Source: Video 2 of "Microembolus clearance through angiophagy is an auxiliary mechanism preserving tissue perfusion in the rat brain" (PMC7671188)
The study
The authors ask how endothelial cells deal with small particles that can block brain vessels (fibrin clots and polystyrene microspheres). They add particles to cultured human endothelial cells and, separately, inject particles into the carotid artery of rats.

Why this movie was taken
It is part of the live imaging of the actin cytoskeleton in cells given particles, here fibrin clots. The cells are human umbilical vein endothelial cells (HUVECs), grown to confluence on fibronectin-coated glass without flow and transduced with lentiviral LifeAct-mTurquoise, which labels F-actin. Left panel: LifeAct (green) and fluorescent fibrin clot (white). Right panel: the same field, LifeAct only, in grey. Single xy plane, inverted microscope, 60x oil objective, 37 °C. Open and filled arrows, where present, were added by the authors. The caption states one image per minute over 8 h, but the printed clock runs from 16 to 615 min (left; the right clock reads 1 min less) over 363 frames, so the interval between frames is uncertain. No scale bar is given.

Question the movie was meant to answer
What happens to the endothelial F-actin and to the fibrin clots over time when the two are together?

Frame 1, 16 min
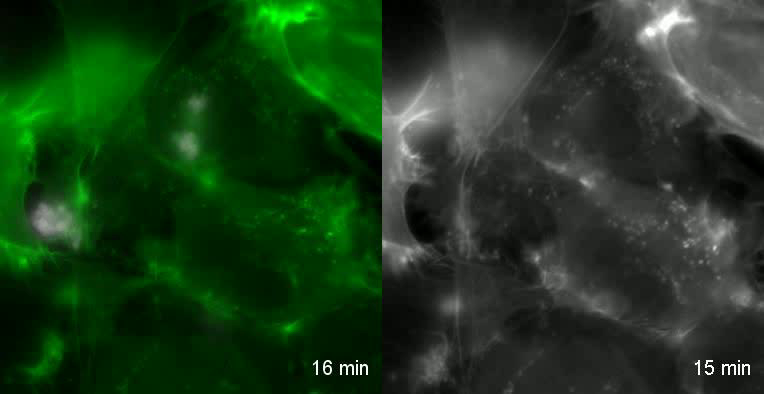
These human umbilical vein endothelial cells form a flat sheet that in a vessel would line the lumen, and their actin network holds that sheet together. Stress fibres pull on the fibronectin beneath, cortical actin braces the cell-cell borders, and branched actin, built by Arp2/3 in other cells, pushes out the membrane folds that can wrap a particle. The experiment asks whether cells without blood flow or phagocyte help turn this machinery on fibrin clots, and what becomes of the clots.

At 16 min the sheet looks like a resting but active monolayer. LifeAct marks F-actin along cell borders, in thin straight bundles and in many small puncta, which could be endocytic actin patches, actin on vesicles or small adhesions. Brightness differs greatly from cell to cell, probably reflecting uneven lentiviral expression as much as actin content. Two small clot pieces lie over a dim cell, and neither has a distinct F-actin ring or cup around it. A larger clot sits beside a dark, actin-poor gap or thin region between cells, next to actin bundles that may be ordinary border structures or an early response. A single plane cannot show whether any clot is on top of a cell, beneath it or already inside.

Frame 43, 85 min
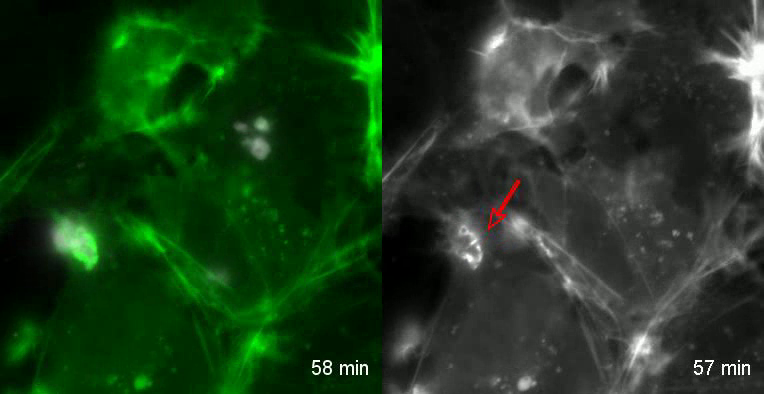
The endothelial cells are now engaging the clots with local actin assembly, apparently the start of engulfment. Where the large clot touches a cell at the edge of the gap, an F-actin arc lines the contact by 23 min on the printed clock and small loops appear from about 27 min (open arrow), brightening into a cluster by 58 min. At first they hug the side facing the cell, and only from about 55 min do fainter loops spread across the clot, so contact probably triggers branched actin that pushes membrane around individual lobes. Bundled adhesions gripping the fibrin could look similar.

The small clots draw much briefer actin. The larger lobe in the dim cell already lies in an actin-poor hole at 18 to 21 min; a thin actin ring surrounds it at 22 to 25 min and is gone by 26 min, and the hole then persists. The ring therefore does not mark the making of the hole. A clot already enclosed that regains actin for a few minutes would fit, as would an indentation from above. Another small clot, in the next cell, comes into view at 18 to 19 min under an intense F-actin patch that is gone at 20 min.

Meanwhile the sheet remodels: the gap widens by 30 min, then neighbouring cells extend partly across it, and stress fibres gather at a junction between several cells, so the monolayer was less settled than "resting" implied.

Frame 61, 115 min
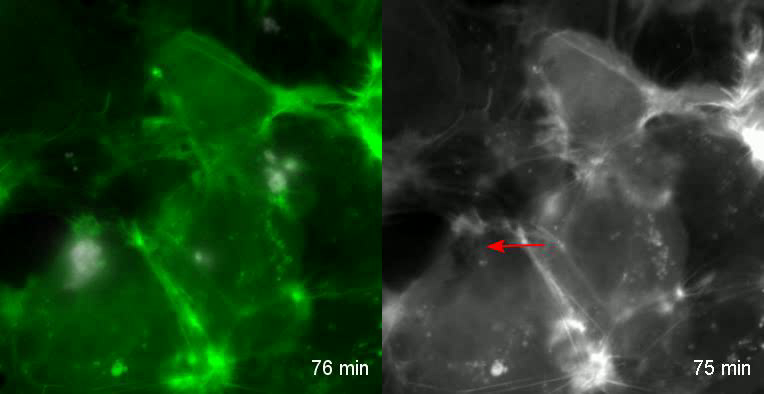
The endothelial cell first extends its actin over the whole large clot, then abruptly dismantles it, as expected if engulfment passes from membrane wrapping to a closed compartment. By 61 min, bright F-actin loops reach the clot's gap-facing side as well. The coat is strongest at about 68 min, more than halves between 69 and 70 min, and has gone by 73 min (filled arrow), when the still-present clot occupies an actin-poor patch. A coat built over some 45 min but lost within about 4 min favours a transient phagocytic structure over stable adhesions. In other phagocytes, actin disassembles as the cup closes; cultured brain endothelial cells also form actin-rich cups around malaria-infected red cells [PMC2912387]. A failed cup or a focus shift remains possible, since the clot also blurs, although nearby stress fibres stay sharp.

The bright upper cell closes its opening by 70 min, with ruffled edges, and then narrows toward its neighbour, while one thick stress-fibre bundle disperses by 73 min. At 75 to 76 min, a curved actin band borders the small clot that had carried the brief ring, now three-lobed; this could be a new cup or just a passing ruffle.

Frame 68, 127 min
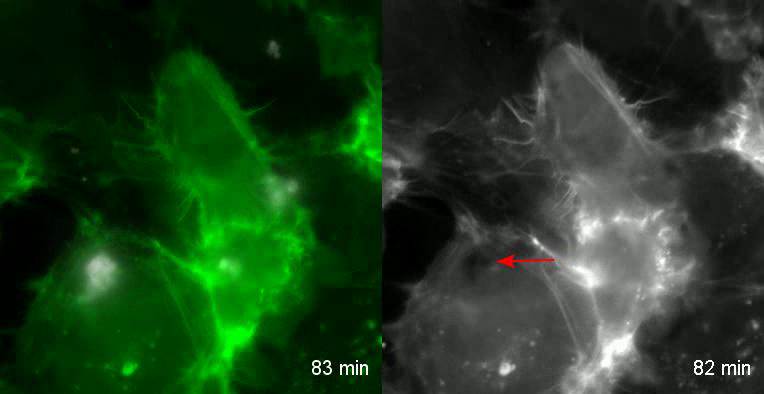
The endothelial cell below the bright upper cell is contracting, probably through actomyosin, faster than the sheet remodelled before. At 78 min it is still broad; from 80 to 81 min F-actin gathers in a bright, spiky rim around its centre, and by 83 min the cell is more compact. This cell carries a small clot near its centre, the one that drew a brief actin patch at 18 to 19 min, but the rim surrounds the whole cell body rather than the clot. The upper cell's thick link to its right-hand neighbour thins by 80 min and is lost by 83 min; it narrows, leaving thin strands along its flanks, probably retraction fibres still anchored to neighbours or fibronectin. Residual thrombin in the clots could drive such RhoA-dependent contraction, but entry into mitosis or injury would also round a cell.

The large clot stays in its actin-poor patch (filled arrow) without rebuilding a coat, and now lies farther inside the cell margin. This weakens the focus-shift explanation and fits uptake, though a clot seated in a surface hollow would look similar. The actin band at the three-lobed clot fades by 78 min, so it was probably a passing ruffle.

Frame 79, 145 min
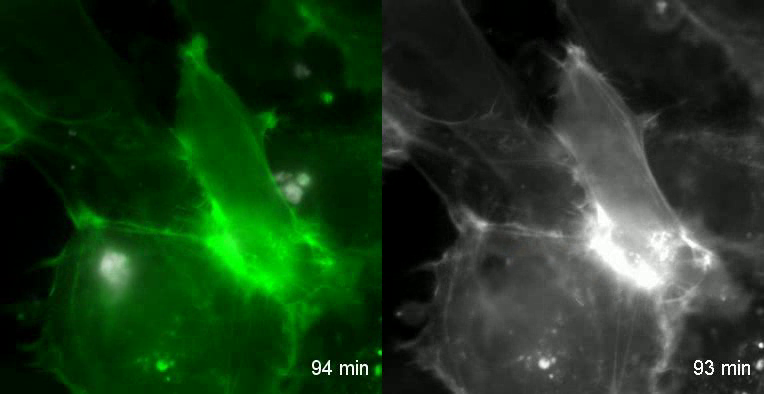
The contraction becomes polarised: the actin-rich body pulls its lower attachment upward, as a cell does when myosin tension outpaces adhesion and its rear releases. The spiky rim breaks up by 86 min, the bright foot at its lower end withdraws between 84 and 89 min, and F-actin piles into a dense crescent by 91 to 93 min. This asymmetry argues against mitotic rounding. No clear border now separates this body from the upper cell, so they could be parts of one cell. The small clot, however, stays within the actin-dense body while the smooth upper part lies clear of it, which favours two overlapping cells.

The dim cell holding the large clot appears to spread beneath the vacated region, while its upper border straightens into a taut-looking actin cable. Its clot keeps its place without a new actin coat, so it is tolerated, whether internalised or not. The three-lobed clot stays behind as the bright cell narrows past it, suggesting that it is held by the dimmer neighbour or the substrate.

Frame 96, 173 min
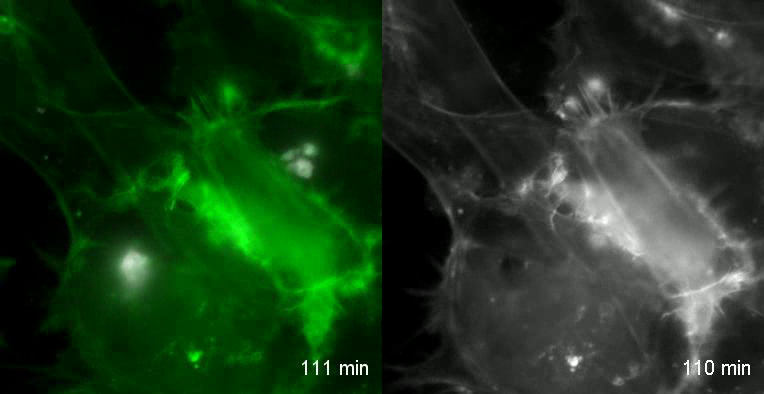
The bright contracted region turns from contraction to spreading at the same end. Its dense F-actin crescent loosens between 93 and 99 min, and from 99 min the lower end pushes out a new foot, probably through branched-actin assembly as RhoA-driven tension eases and Rac takes over. By 107 min a curved bundle separates foot from broad body, like the transverse arcs behind lamellae in other cells. The opposite tip withdraws between 101 and 107 min, leaving spiky retraction fibres. The small clot meanwhile stays in the actin-rich flank beside the dim cell, so the foot and the withdrawing tip may belong to two overlapping cells rather than to one cell reversing its polarity. Either way, the lower retraction was a temporary pull, and this recovery argues against lethal injury.

The taut cable along the dim cell's upper border frays from 99 min and is lost by 107 min, presumably as tension on that junction drops. The large clot, still uncoated, shifts with the dim cell's puncta while the three-lobed clot does not follow, so the dim cell probably carries it, inside or firmly attached.

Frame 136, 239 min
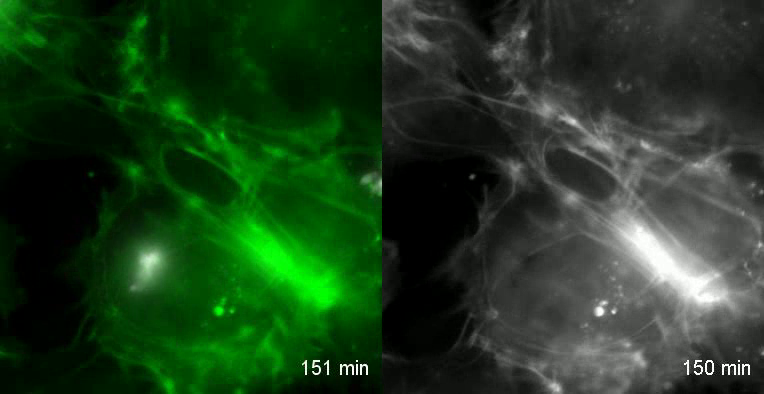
The overlapping endothelial cells sort themselves apart. From 118 to 131 min on the printed clock the broad body I called one bright cell dims to a flat sheet bounded by curved cables, while a narrow, actin-rich strip stays bright beside it. The small clot lies in the strip, not the sheet, until it becomes too faint to follow at about 150 min. This strongly supports two overlapping cells, with the strip being the one that contracted at 80 to 94 min. The strip's lower foot extends until about 131 min, then pulls back as parallel bundles align, so its spreading was again temporary.

Another cell advances from above with a ruffled front by 131 min, probably driven by Rac and Arp2/3, and covers much of the gap by 151 min. A smaller opening, framed by taut-looking cables, persists beside the junction, so tension there is not yet resolved.

The dim cell keeps its large clot, uncoated, though the clot's outline lengthens, from turning, deformation or focus. The three-lobed clot travels out toward the side, away from the large one, which makes fixed anchorage to the substrate unlikely; a moving cell probably carries or pushes it.

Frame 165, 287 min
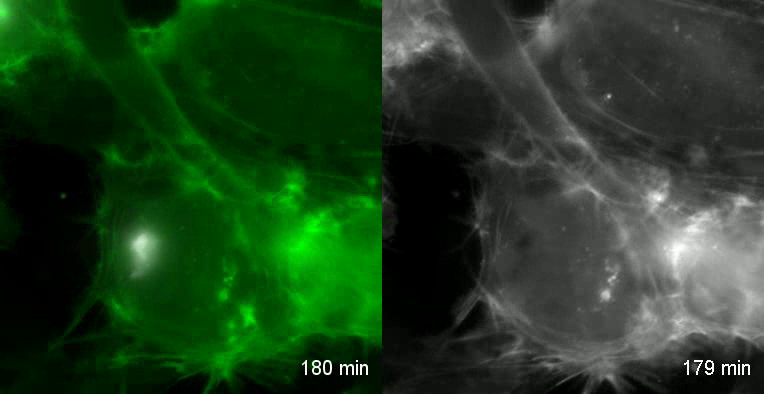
The actin-rich strip gives up its stretched, contractile shape and moves off the dim cell as a broader body, in keeping with two overlapping cells. Its parallel bundles fan out by 156 min on the printed clock, then its brightest part shortens into a diffuse glow by 166 min, as expected where a thick cell body rises above the focal plane. Afterwards it lies to the side with ruffled edges, probably because bundle tension eases while Arp2/3-driven protrusion takes over.

The dim cell rounds its outline with curved bundles and keeps spiky attachments along its free margin. The junctional opening narrows and is covered by 180 min, while another opens above from 166 min; by 180 min a smooth-sided process lies there, so gaps are transient.

The dim cell keeps the large clot without an actin coat. The LifeAct-poor hole at the clot, present ever since the coat was lost, persists but is shallower than at 73 to 110 min. A compartment or surface pocket now partly above or below the focal plane would explain this. The three-lobed clot leaves the field by 161 min, so its fate is unknown.

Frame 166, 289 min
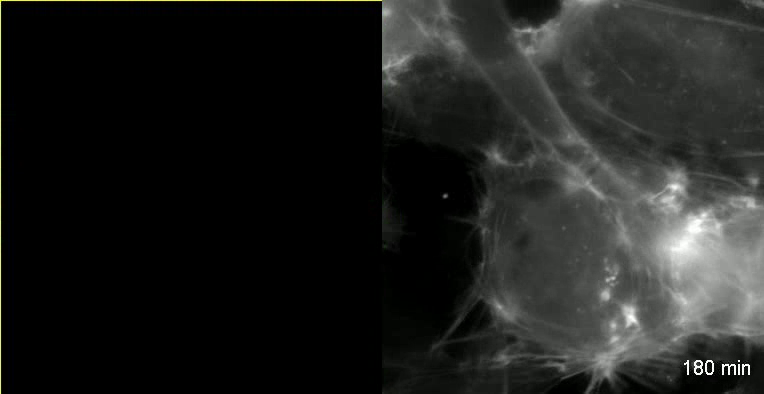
The endothelial sheet barely changes over this minute, so its overall architecture is stable on this timescale. The left panel's complete blackout is a gap in the recording, not loss of the clot or of F-actin: LifeAct still shows the dim cell's curved bundles, spiky attachments and the actin-rich body beside it.

The grey panel has now reached 180 min, the time printed on the last left-hand image, so the two can be compared directly. The dim cell has a small LifeAct-poor spot where the large clot lay, with no actin ring around it. This again fits a clot in a compartment that has shed its coat, although a surface pocket would also exclude LifeAct.

Near its border with the bright body, the dim cell shows a more distinct F-actin clump below the persistent puncta. Local actin assembly on vesicles or at an adhesion could produce it, but the whole panel is sharper, so focus may explain it.

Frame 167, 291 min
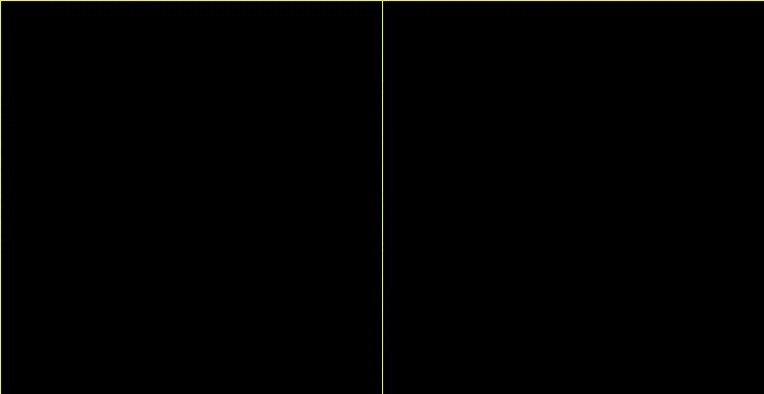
The endothelial cells cannot be followed here, because both panels are now black and no clock is printed. This is a break in the recording: even complete actin disassembly would leave LifeAct-mTurquoise diffuse in the cytoplasm, and it would not also remove the LifeAct signal from every cell at once.

The last visible state therefore stands, with the dim cell spread beside the actin-rich body and a LifeAct-poor spot, without an actin ring, where the large clot lay. Whether that clot is enclosed, degraded or only seated in a surface pocket remains open. The length of the break is unknown, so any difference when the cells reappear cannot be taken as a sudden change.

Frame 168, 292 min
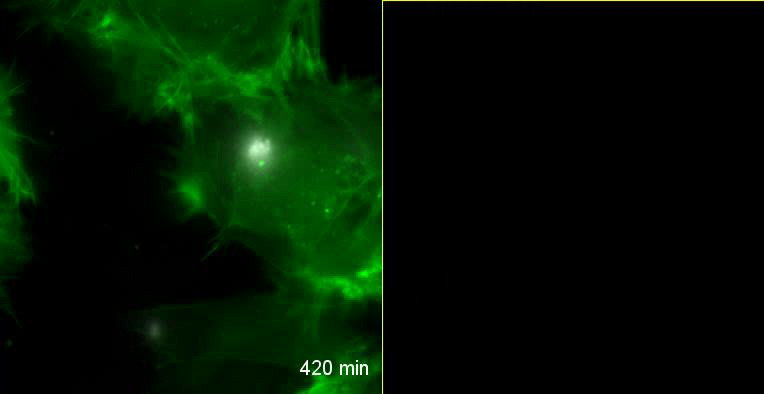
The endothelial cells reappear at 420 min on the printed clock, four hours after the last visible image, with a much more open sheet. A wide cell-free space now separates them, and the cell bearing the bright clot ends in spikes and an actin-rich tuft, probably retraction fibres and remaining adhesions. Weakened junctions or contraction could open the sheet this far, but the stage may also have moved to another field, so I cannot confirm that this is the earlier dim cell or clot.

The clot lies well inside the cell outline and has no continuous F-actin ring. One compact LifeAct spot touches its lower edge, perhaps an actin patch on a vesicle or a remnant of a coat. This resembles the uncoated state seen earlier, but enclosure remains unproven. Strong clot fluorescence means that at least some labelled fibrin persists; its broad halo suggests part lies out of focus. Near the cell's opposite side, small LifeAct rings surround dark holes, possibly vesicles or membrane folds.

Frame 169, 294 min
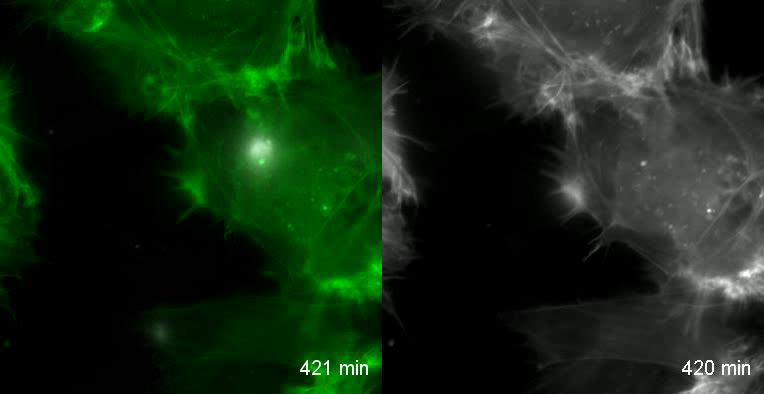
The clot-bearing endothelial cell is under tension at its free margin and is letting go of one anchor. The LifeAct panel, back at 420 min, shows this edge curving inward between spiky attachment points, as a membrane does when actomyosin pulls between fixed adhesions. By 421 min the spiked lower corner and its thin web have largely gone, while the actin-rich tuft beside it persists with extended spikes. Adhesion release followed by retraction fits, although a focus shift could hide so thin a web, and if the printed clock is right this is fast. F-actin at the border with the cell above also rearranges, so that junction is active.

The clot stays put, and the compact LifeAct spot stays with it. LifeAct alone shows no ring and no obvious hole there, unlike the earlier LifeAct-poor patch. The clot therefore probably displaces little cytoplasm in this plane, lying above or below it; enclosure remains unproven.

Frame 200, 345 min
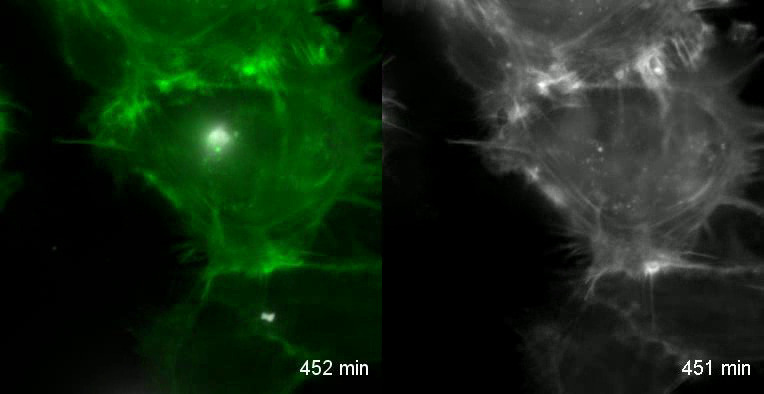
The clot-bearing endothelial cell shifts toward the wide gap while pulling away on its opposite side, probably by protrusion coupled to actomyosin contraction. The lower corner's release did not last: by 437 min on the printed clock, that end overlaps the cell below. The tuft at the free margin flares from about 440 to 448 min, then flattens along the edge by 452 min, more like a ruffle than a fixed adhesion. Spikes and new openings along the far flank suggest junctions giving way, and short bundles cross the upper border like the tension-bearing junctions described in other endothelium.

The large clot and its LifeAct spot travel together with the cell, so the spot is probably physically linked to the clot or its compartment. The thin cell below withdraws its free end from the gap, drawing out straight trailing strands, and a second small clot travels with that end, never far behind the withdrawing margin and without a visible actin ring. Stage drift cannot explain this, because the large clot moves the opposite way. The retreating cell probably carries or drags the small clot, rather than moving it inward through its own cytoplasm. By 447 min another dim cell occupies much of the ground it has left.

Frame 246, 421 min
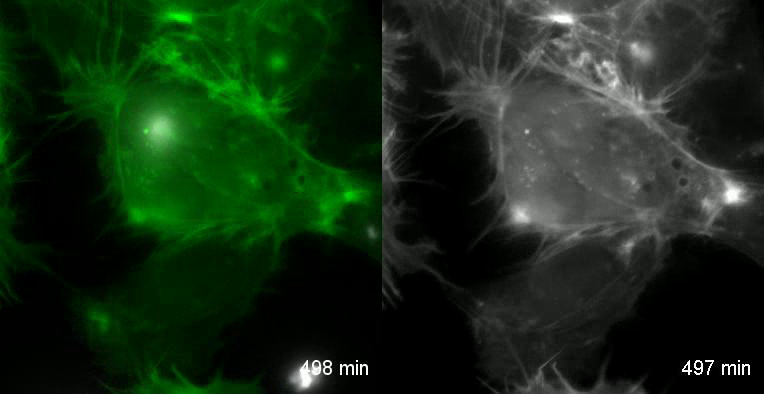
The clot-bearing endothelial cell concentrates tension at a few corners, probably as myosin pulls between the strongest adhesions. From 475 min on the printed clock its rounded flank tapers; by 498 min a taut actin cable runs to its actin-rich tip, and another curves down the gap-facing margin to a spiky fan. The junction with the cell above first gathers F-actin into a star-like focus, strongest from about 483 to 491 min, then shows actin loops and thin bridging strands as the focus lies farther off, suggesting a contact being stretched.

Near the tip, LifeAct rings without clot signal come and go. One forms at the base of a bright process at about 472 min and fades by 482 min; a compact ring flares at 484 to 485 min, and a brighter pair at 491 to 493 min. Between and after them dark, actin-poor holes remain, one thinly rimmed at 496 min. Macropinosomes that gain and lose actin coats would fit; membrane folds could look similar.

The large clot remains uncoated and blurs from 483 min while its LifeAct spot stays sharp and shifts to its side. The two therefore probably lie at different heights, weakening the physical link I proposed. The small clot keeps moving the same way, at the margin of the thin cell that is retreating past the tip.

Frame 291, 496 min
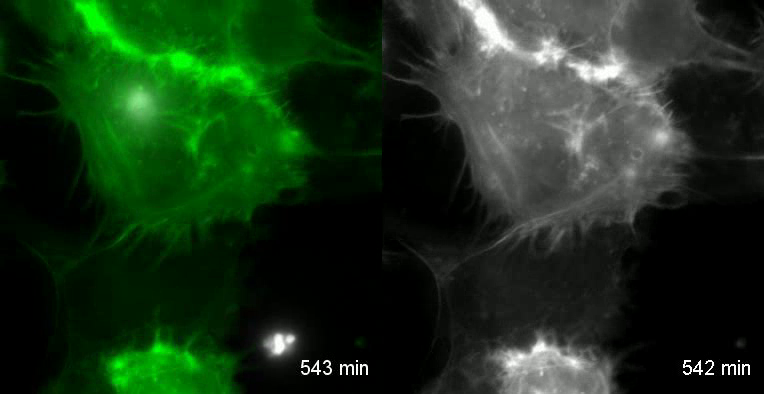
The clot-bearing endothelial cell relaxes its corner-to-corner tension and becomes rounder, as expected when myosin pull shortens a weakly anchored tip. That tip splays at 505 min on the printed clock, then withdraws by 528 min, trailing straight threads, probably retraction fibres. The concave gap-facing flank bulges outward, with short spikes along it and parallel bundles behind, so adhesion is now spread along the edge rather than held at a few corners.

The stretched upper contact does not break: the cell above brings up a bright rounded edge at 513 to 521 min, and a thick F-actin belt lines the border from about 525 min, suggesting junction reinforcement or overlapping ruffles. LifeAct rings without clot signal flare again near the old tip, at 530 min and repeatedly from 532 to 539 min, leaving a dark hole with only a faint rim at 542 to 543 min. This again resembles macropinosomes that gain and shed actin.

The large clot stays uncoated, and its LifeAct spot fades, so the two were probably not stably linked. A clot in the apparently cell-free gap stays sharp while the cell's clot is blurred, suggesting that the latter sits at a different height, on or inside the cell. The small clot reaches the edge of the field at about 516 min and is lost from view, fate unknown.

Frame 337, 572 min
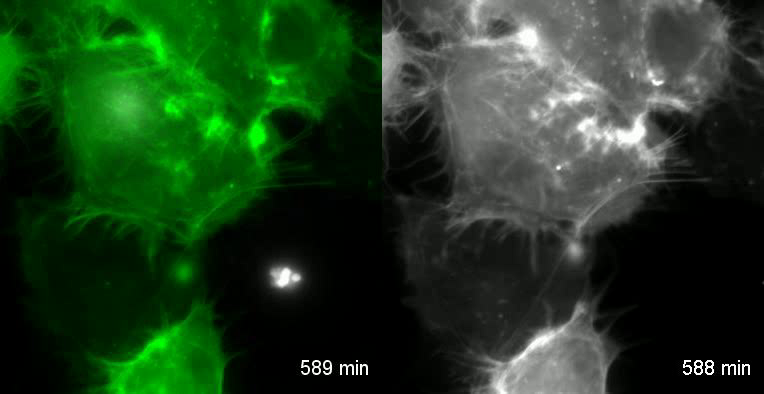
The clot-bearing endothelial cell moves its contractile actin from belt to corner as it advances over the dim cell toward the lower one, which extends a pointed tip by 589 min on the printed clock. The thick border belt breaks up by 551 min, and F-actin concentrates where the neighbours meet, strongest between 561 and 573 min. It then shifts down the gap-facing margin and ends as jagged ruffles beside a new opening, suggesting strain and repair at that contact.

The LifeAct rings return as separate brief flares, at 549 to 551, 557 to 559 and 564 to 566 min, with one more at 576 to 577 min. Each lasts a few minutes, and between several of them a dark hole of similar size lies nearby, so at least one vesicle probably regains and loses actin repeatedly. Repeated actin flashes are known on macrophage phagosomes, where they depend on Arp2/3 [PMC2920849]; none of these rings encloses clot signal, so here they may be macropinosomes.

Ruffles beside the large clot at 551 min vanish by 558 min without a coat. The clot only blurs, so degradation cannot be inferred. The free clot shifts with nearby debris, probably stage drift, and remains untouched by a cell. A round LifeAct-positive body at the retracting tip swings out over the gap and is back against the cell by 583 min, so it is probably shed cytoplasm still tethered on a retraction fibre.

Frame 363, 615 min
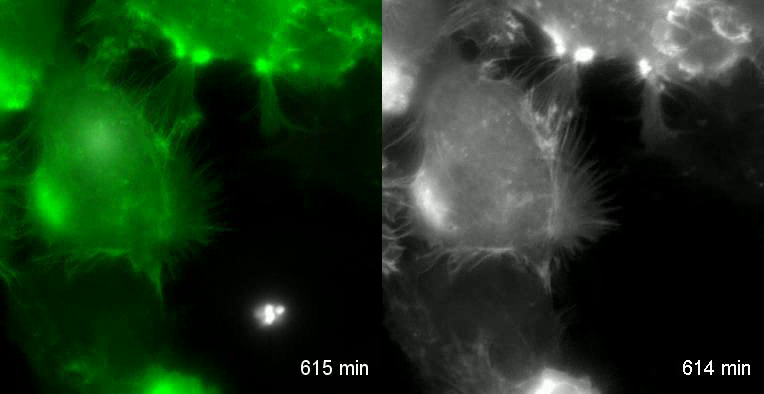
The clot-bearing endothelial cell and the cell above lose most of their contact, so the repair I suggested there did not hold. The jagged ruffles break up by 598 min on the printed clock, leaving parallel strands across the contact. The upper cell gathers a thick actin band at 602 min, then recoils; by 615 min it keeps two intense F-actin foci with thin fans trailing beneath, probably contracted anchor points with retraction fibres. Its recoil opposes the shared shift of both clots, so stage drift cannot explain it.

The freed margin of the clot-bearing cell pushes out a rounded, ruffle-edged lamella at 602 min, probably through Arp2/3. This becomes a thin spiky fan behind which an actin cable forms, suggesting protrusion giving way to tension. F-actin brightens on the opposite flank, perhaps in a contracting or thicker rear.

The large clot moves with its cell, still fluorescent, blurred and without an actin ring. The movie ends with fibrin persisting and its enclosure or degradation unproven.

